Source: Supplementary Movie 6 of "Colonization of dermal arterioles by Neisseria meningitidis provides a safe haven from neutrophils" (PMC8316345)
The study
The authors graft human skin onto immunodeficient SCID/Beige mice, so that human dermal vessels join the mouse circulation and carry mouse blood. They inject Neisseria meningitidis into the bloodstream and use intravital microscopy to study how mouse neutrophils respond in different vessel types.

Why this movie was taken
It is part of the description of neutrophils in infected arterioles. Magenta: mouse neutrophils (anti-Ly-6G). Green: iRFP-expressing bacteria. Grey: human endothelium (UEA-1 lectin), here a human arteriole. Red: mouse endothelium (anti-mouse CD31), here adjacent mouse venules. Images are maximum-intensity projections from a spinning-disk confocal. The first frame carries all four labels and reads 07:00:00 (h:min:s; the caption gives 7 h post-infection). The last frame is a different view labelled only for neutrophils and bacteria and reads 05:59:30, so the clock is not continuous through the file; the caption does not describe this second view. The frame interval is not stated. Scale bar 20 µm.

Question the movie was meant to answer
Where are the neutrophils relative to the vessels and bacteria, and how do they move in the infected human arteriole compared with the adjacent mouse venules?

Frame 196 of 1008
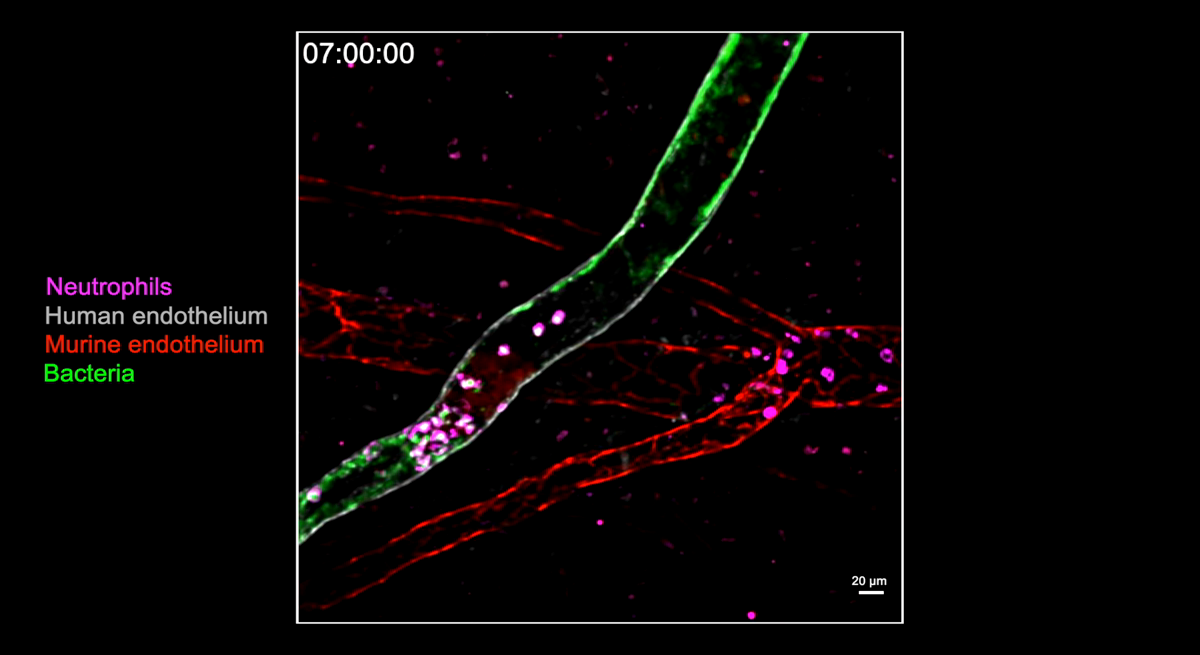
A human arteriole in the skin graft carries mouse blood, so mouse neutrophils meet bacteria growing on human endothelium. Neisseria meningitidis is known to attach by type IV pili, exclusively to the human vessels of such grafts (PMC3554624), and to multiply into aggregates along the vessel wall. Neutrophils normally leave the flow in venules, where selectins slow them and integrins then arrest them and let them crawl; in arterioles, fast flow and scarce selectins usually discourage this. The adjacent mouse venules therefore provide a comparison for whether, and how, neutrophils engage an infected arteriole.

At 7 h, infection is established: bacteria coat long stretches of the UEA-1-labelled wall, thin out in the middle segment, and reappear densely at the lower end, while the CD31-labelled venules show no comparable colonization. Neutrophils already lie within the arteriole's outline, unevenly distributed. Many pack together among bacteria in the lower segment, a few sit singly to either side, and the heavily coated upper segment has almost none. Other neutrophils gather where the venules join. Diffuse CD31 signal beside the arteriolar cluster may be mouse platelets, which carry CD31; platelet aggregates and mild thrombosis occur in these grafts by 6 h (PMC3554624). A single projection cannot establish adhesion, crawling or phagocytosis, nor exclude cells lying just outside the wall, as the study's other arteriole movie shows through 6 h.

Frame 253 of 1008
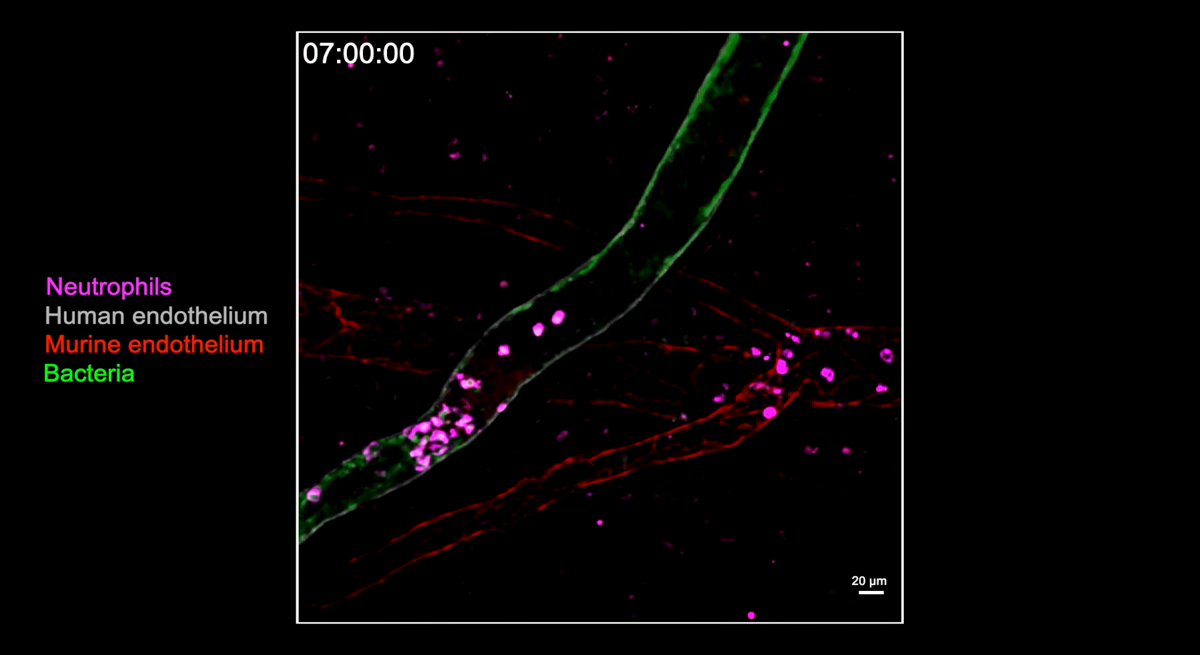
The system has not moved on: the clock stays at 07:00:00 and every neutrophil keeps its place and shape. The bacterial and both endothelial signals dim together, which is a fade in the edited movie rather than bacterial killing or vessel loss. This stillness therefore says nothing about whether the neutrophils are arrested.

The held image does suggest a difference between the two neutrophil populations. Neutrophils in the arteriole combined Ly-6G with a second signal, giving them pale centres that lose much of that paleness as the other labels fade, whereas those at the venule junction carry Ly-6G almost alone. The second signal could be iRFP bacteria or UEA-1-labelled material. In the dense cluster it may simply be overlap in projection, but the three isolated cells in the sparsely colonized middle segment show it too, so they may be carrying bacteria, bound or engulfed. The merged channels cannot confirm this.

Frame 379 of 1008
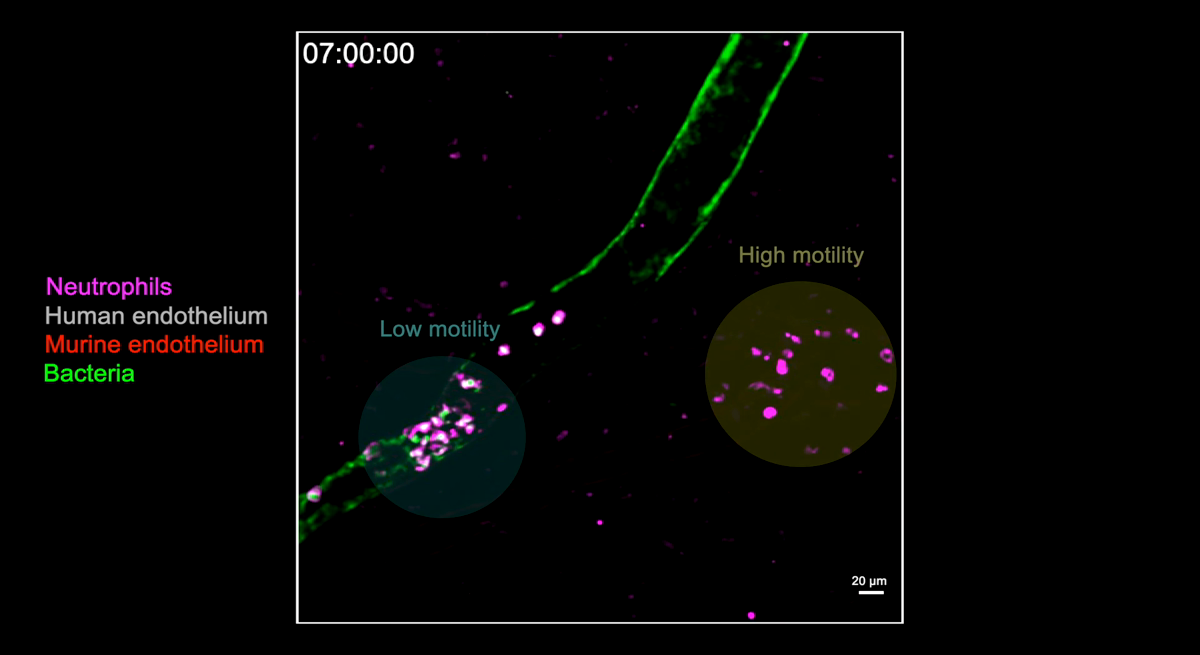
Neutrophils in the arteriole appear to be carrying bacteria, while those at the venule junction do not. With Ly-6G alone, both groups look alike. When the iRFP signal returns without UEA-1, the pale centres reappear in the arteriolar cluster and in the three isolated cells, which settles my earlier doubt: the second signal comes from the bacterial channel, not human endothelium. Equally bright venule neutrophils stay negative, which argues against simple bleed-through. The isolated cells lie where little wall-bound iRFP overlaps them, so uptake is likely, though surface-bound bacteria would look similar in projection.

The wall coat is also thin around these cells; clearance or patchy colonization could explain that.

The authors label the arteriolar group low motility and the venule group high motility, but the clock is still held at 07:00:00 and no cell moves, so that contrast is not yet shown. If it holds, neutrophils probably stop to engulf bacteria in the arteriole and keep crawling in the venules.

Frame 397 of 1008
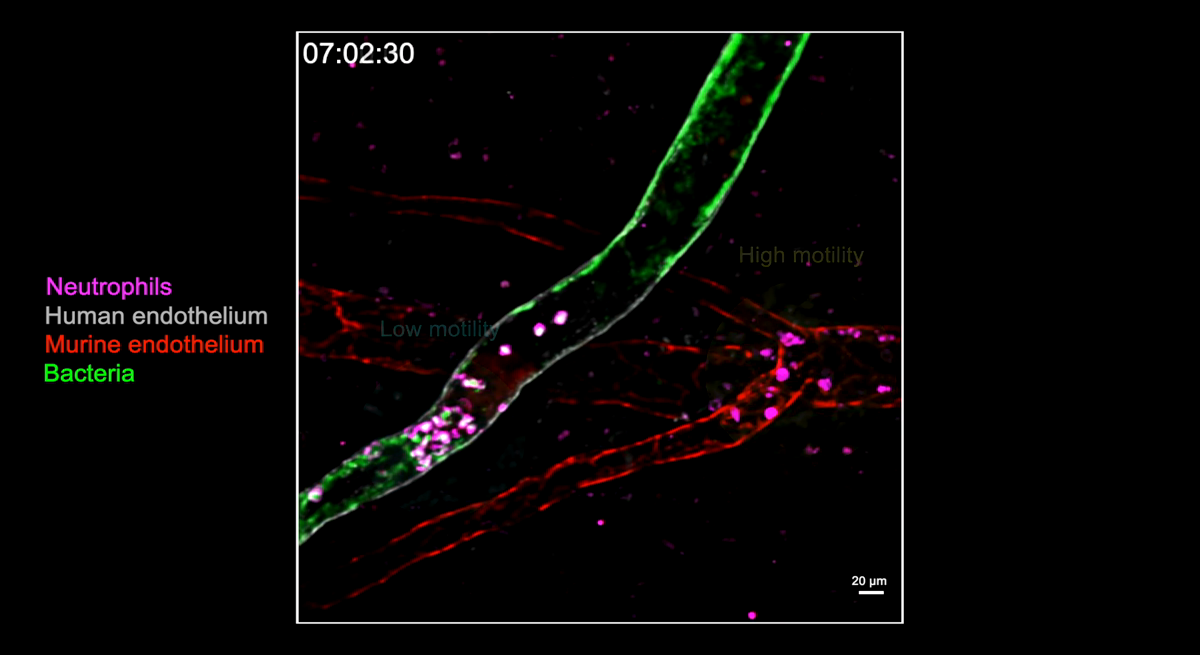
The first real motility contrast now appears: over 2.5 minutes, neutrophils at the venule junction rearrange while those in the arteriole stay almost where they were. Several venule neutrophils change outline and position by roughly a cell diameter, some now lying along the CD31-labelled walls. This fits crawling, which in other venules depends largely on β2 integrins binding ICAM-1. With one time step, though, I cannot always match cells, and exchange through flow could explain some changes. Two rounded neutrophils there barely move, so the venule group is mixed.

In the arteriole, the dense cluster keeps its arrangement and the three isolated iRFP-positive cells shift hardly at all. Holding position in a perfused vessel would imply firm adhesion, and engulfing bacteria may slow them, but flow is not visible here and crowding or a thrombus could also hold the cluster. The diffuse CD31 signal lies within the arteriole's outline next to the cluster, keeping platelets plausible. The returning endothelial labels are an editing fade.

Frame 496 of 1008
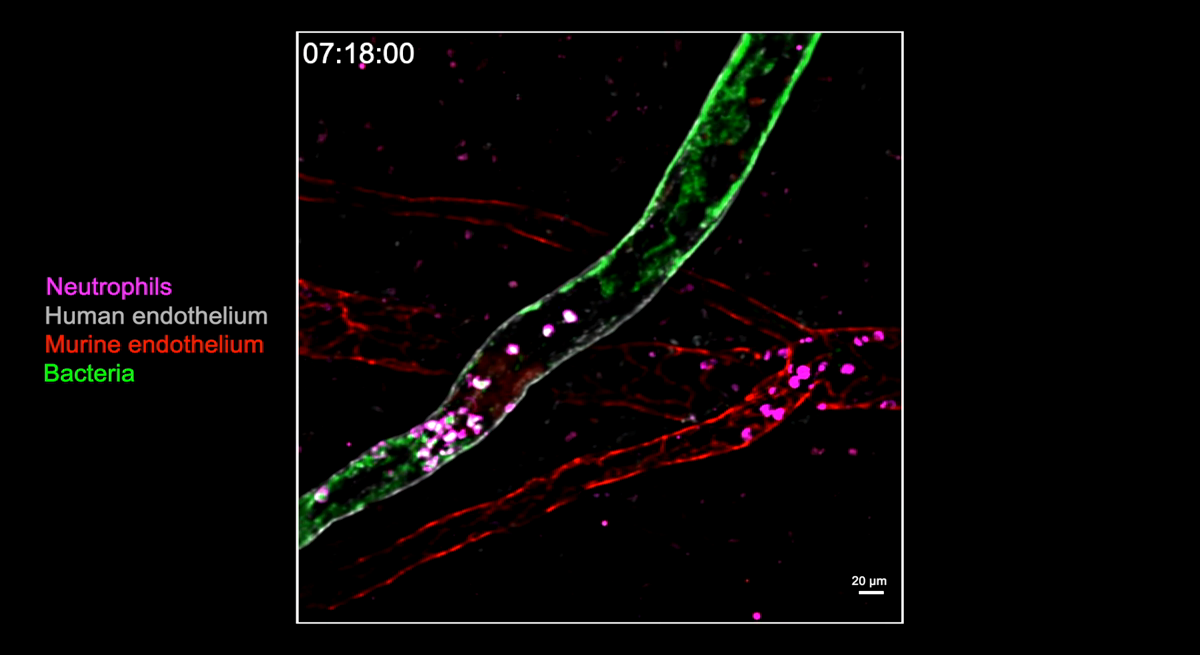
The motility contrast now holds over 15.5 minutes, and the mouse venules are visibly perfused. In half a minute, junction neutrophils keep only about half of their outline in place, against nearly nine tenths in the arteriole. There the three isolated iRFP-positive neutrophils keep their spacing and move about 7 µm, as far as the wall itself; the cluster changes only slightly inside.

Neutrophils also travel in a mouse vessel that passes the arteriole in projection and appears to continue into the junction. They show up repeatedly as trains or pairs of Ly-6G images present for single time points, probably the same cells caught at successive depths while rolling or carried slowly by flow. The junction is therefore supplied from blood, although its total Ly-6G area rises only modestly, so cells probably also leave. A large iRFP-positive, Ly-6G-poor streak crosses the venule lumen at about 07:09, probably a circulating bacterial clump, and does not settle.

Prolonged holding in the arteriole fits firm adhesion and bacterial handling, but sluggish flow or a thrombus could also explain it, and the diffuse CD31 patch persists.

In the upper arteriole, iRFP across the vessel face roughly doubles and joins into strands. That is probably too fast for division alone, so spreading, fusion or a focus shift must contribute. Neutrophils still do not accumulate there.

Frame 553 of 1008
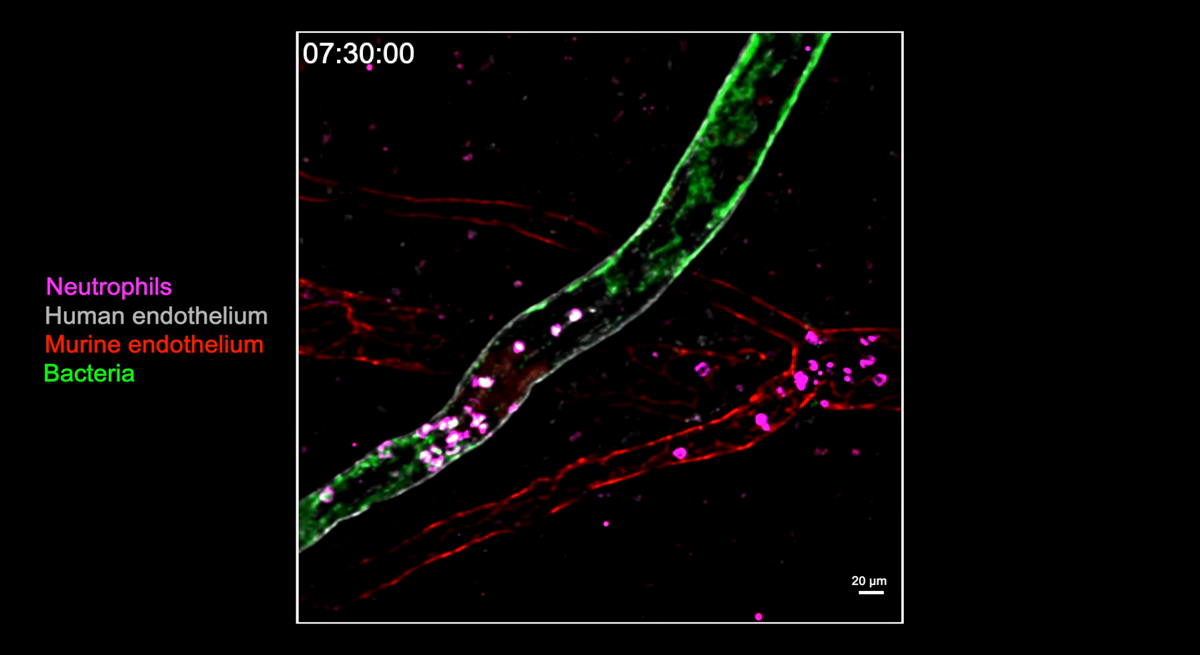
One venule neutrophil now shows what crawling looks like here, and another arrives from blood. The crawler has rested in the venule branch just off the junction; from about 07:20 it travels roughly 55 µm along that branch in four minutes, elongating on the way, then rounds up and stays put. That is about 13 µm per minute, compatible with integrin-dependent crawling and slower than carriage by blood. At 07:19 a pair of Ly-6G images appears in the mouse vessel leading from the arteriole to the junction, and at the next time point a new neutrophil sits at the junction's corner and remains nearby, which fits capture from flow. Further Ly-6G streaks pass along that vessel later. Other junction neutrophils reshuffle, while a nearby clump moves little, so the venule population is mixed.

In the arteriole, the isolated iRFP-positive neutrophils have kept their places for half an hour apart from the wall's drift, but they are not inert: one puts out short protrusions, comes about 4 µm closer to its neighbour, and draws back. The cluster rearranges slightly inside. Sustained adhesion during bacterial handling remains likely, but the persistent CD31 patch keeps thrombus-related trapping possible.

The upper bacterial strands stop brightening and still attract no neutrophils, so this interval adds no support for rapid aggregate growth.

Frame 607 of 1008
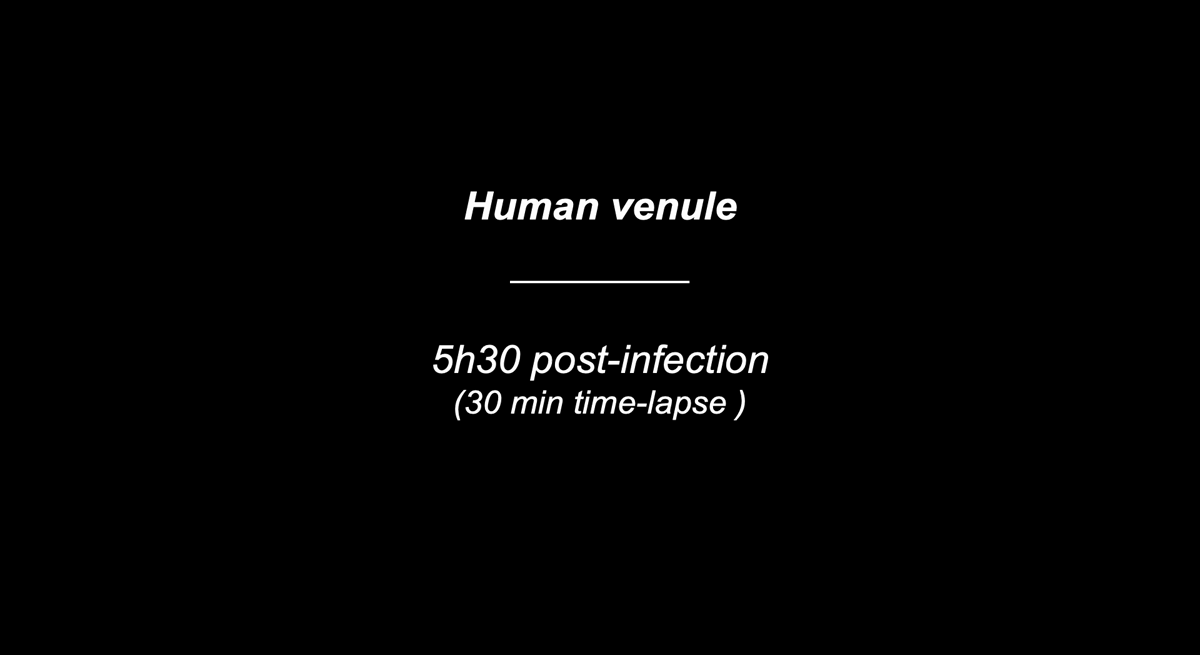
No cells are shown here: the arteriole sequence has ended at 07:30:00, and a title introduces a human venule filmed for 30 minutes from 5 h 30 post-infection. It is a separate recording at an earlier stage of infection, so nothing in it can be read as a later step of the arteriolar response.

The change of vessel matters because the first comparison mixed three differences: the mobile neutrophils were in vessels that were venules, lined by mouse endothelium, and free of obvious bacterial colonization. A human venule keeps the endothelial species constant and, if colonized, the bacterial target too. If neutrophils there crawl and accumulate on bacteria, venular adhesion molecules or slower flow probably account for much of the contrast. If they hold still once loaded with iRFP bacteria, bacterial handling itself becomes the better explanation. The 1.5-hour difference in infection time remains a confounder, since bacterial load and endothelial activation may differ.

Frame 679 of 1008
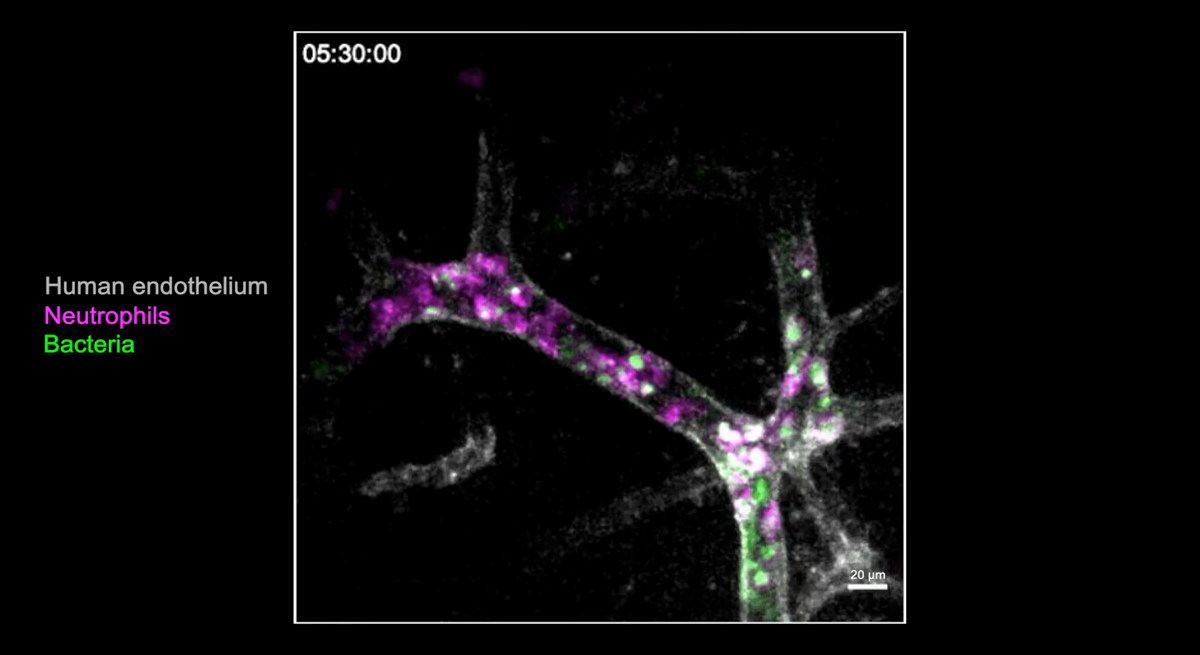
In this human venule, mouse neutrophils have been recruited in large numbers by 5 h 30. They nearly fill the lumen around the far branch point and continue in groups down the main segment to the next junction. The vessel is lined by UEA-1-positive human endothelium, so human endothelium itself does not prevent mouse neutrophils from accumulating. Venular selectins, probably E-selectin on activated endothelium, and slower flow could explain this abundance, though neither is visible.

The neutrophils meet bacteria in differing states: the densest group has only small iRFP foci among or over its cells, the junction holds very bright overlaps of Ly-6G with iRFP and perhaps UEA-1, and the branch below it has a more continuous bacterial coat with fewer neutrophils. Clearance where neutrophils are densest would fit, but so would uneven colonization. The overlaps suggest uptake without proving it. This is the opening time point, so crawling cannot yet be judged.

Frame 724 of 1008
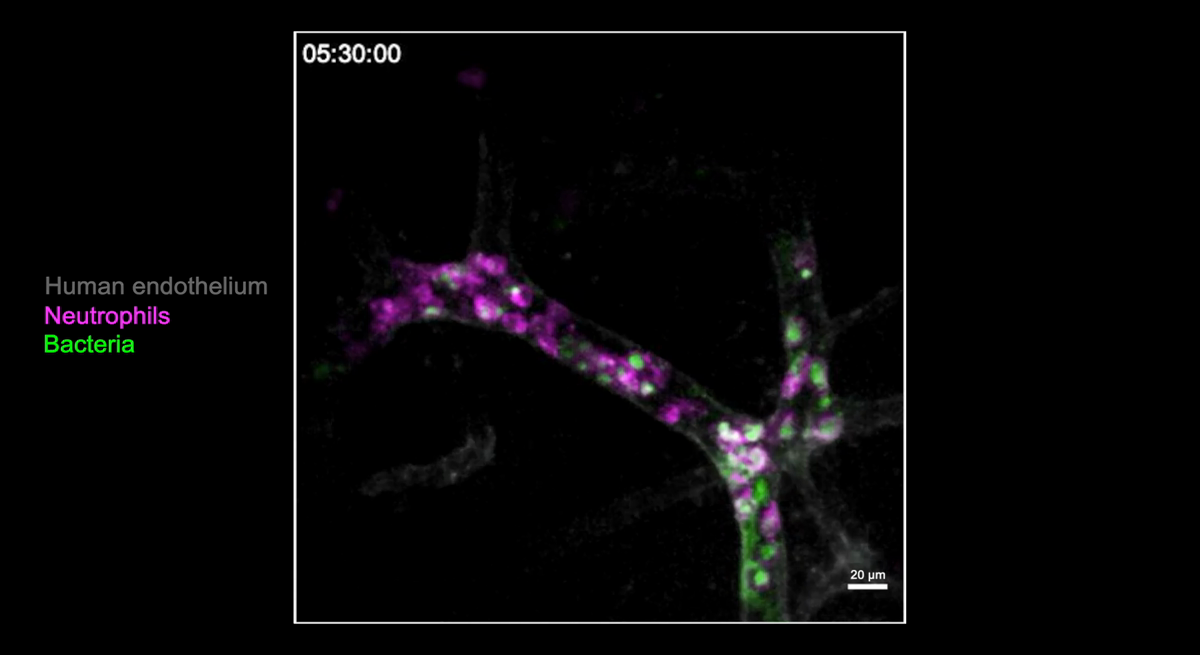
The neutrophils and bacteria have not moved: the clock is held at 05:30:00, and only the UEA-1 signal is being faded, so the dimming vessel walls do not mean endothelial loss.

As the endothelial signal drops, neutrophils in this human venule show a closer association with bacteria. The bright junction cells lose some whiteness but keep strong Ly-6G and iRFP together, so UEA-1 contributed only part of that overlap. In the side branch above the junction, several cell-sized Ly-6G outlines partly surround an iRFP core, as expected if neutrophils have engulfed bacteria, although bacteria stuck above or below a cell would project the same way. Many neutrophils in the dense group on the far side of the junction remain largely iRFP-poor. The venule therefore probably holds both loaded and unloaded neutrophils, which will help separate the effect of bacterial handling from that of vessel type once the cells move.

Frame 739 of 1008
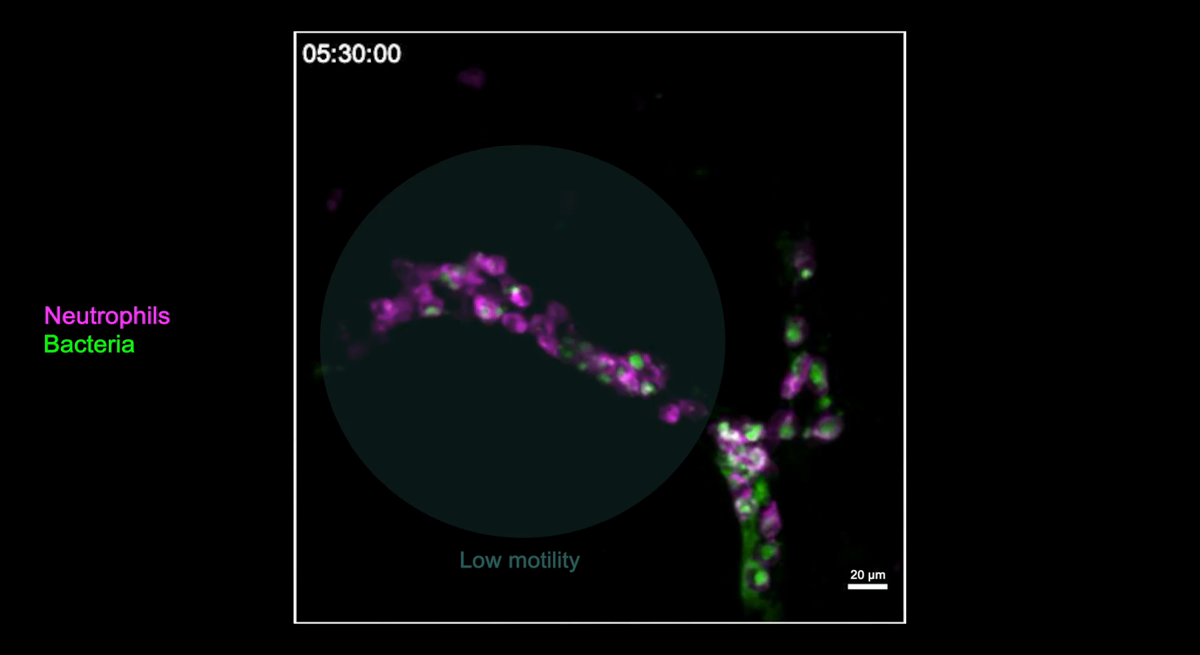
The neutrophils still have not moved, because the clock is held at 05:30:00. The authors now mark the densely packed far group as low motility, but that is their claim until time runs.

With UEA-1 removed completely, the junction neutrophils keep their very bright overlap of Ly-6G and iRFP, and the side-branch neutrophils keep their iRFP cores. This association is therefore with bacteria rather than human endothelium, which strengthens the case for uptake without excluding overlap in depth.

The marked group is mixed: some neutrophils near the junction overlap strong iRFP cores, while many farther from it show little iRFP. If both kinds hold still, a visible bacterial load in each cell cannot be the whole cause; crowding, firm adhesion or poor flow would probably contribute. Low motility here would also mean that a venule does not by itself guarantee crawling, weakening a simple arteriole-versus-venule explanation.

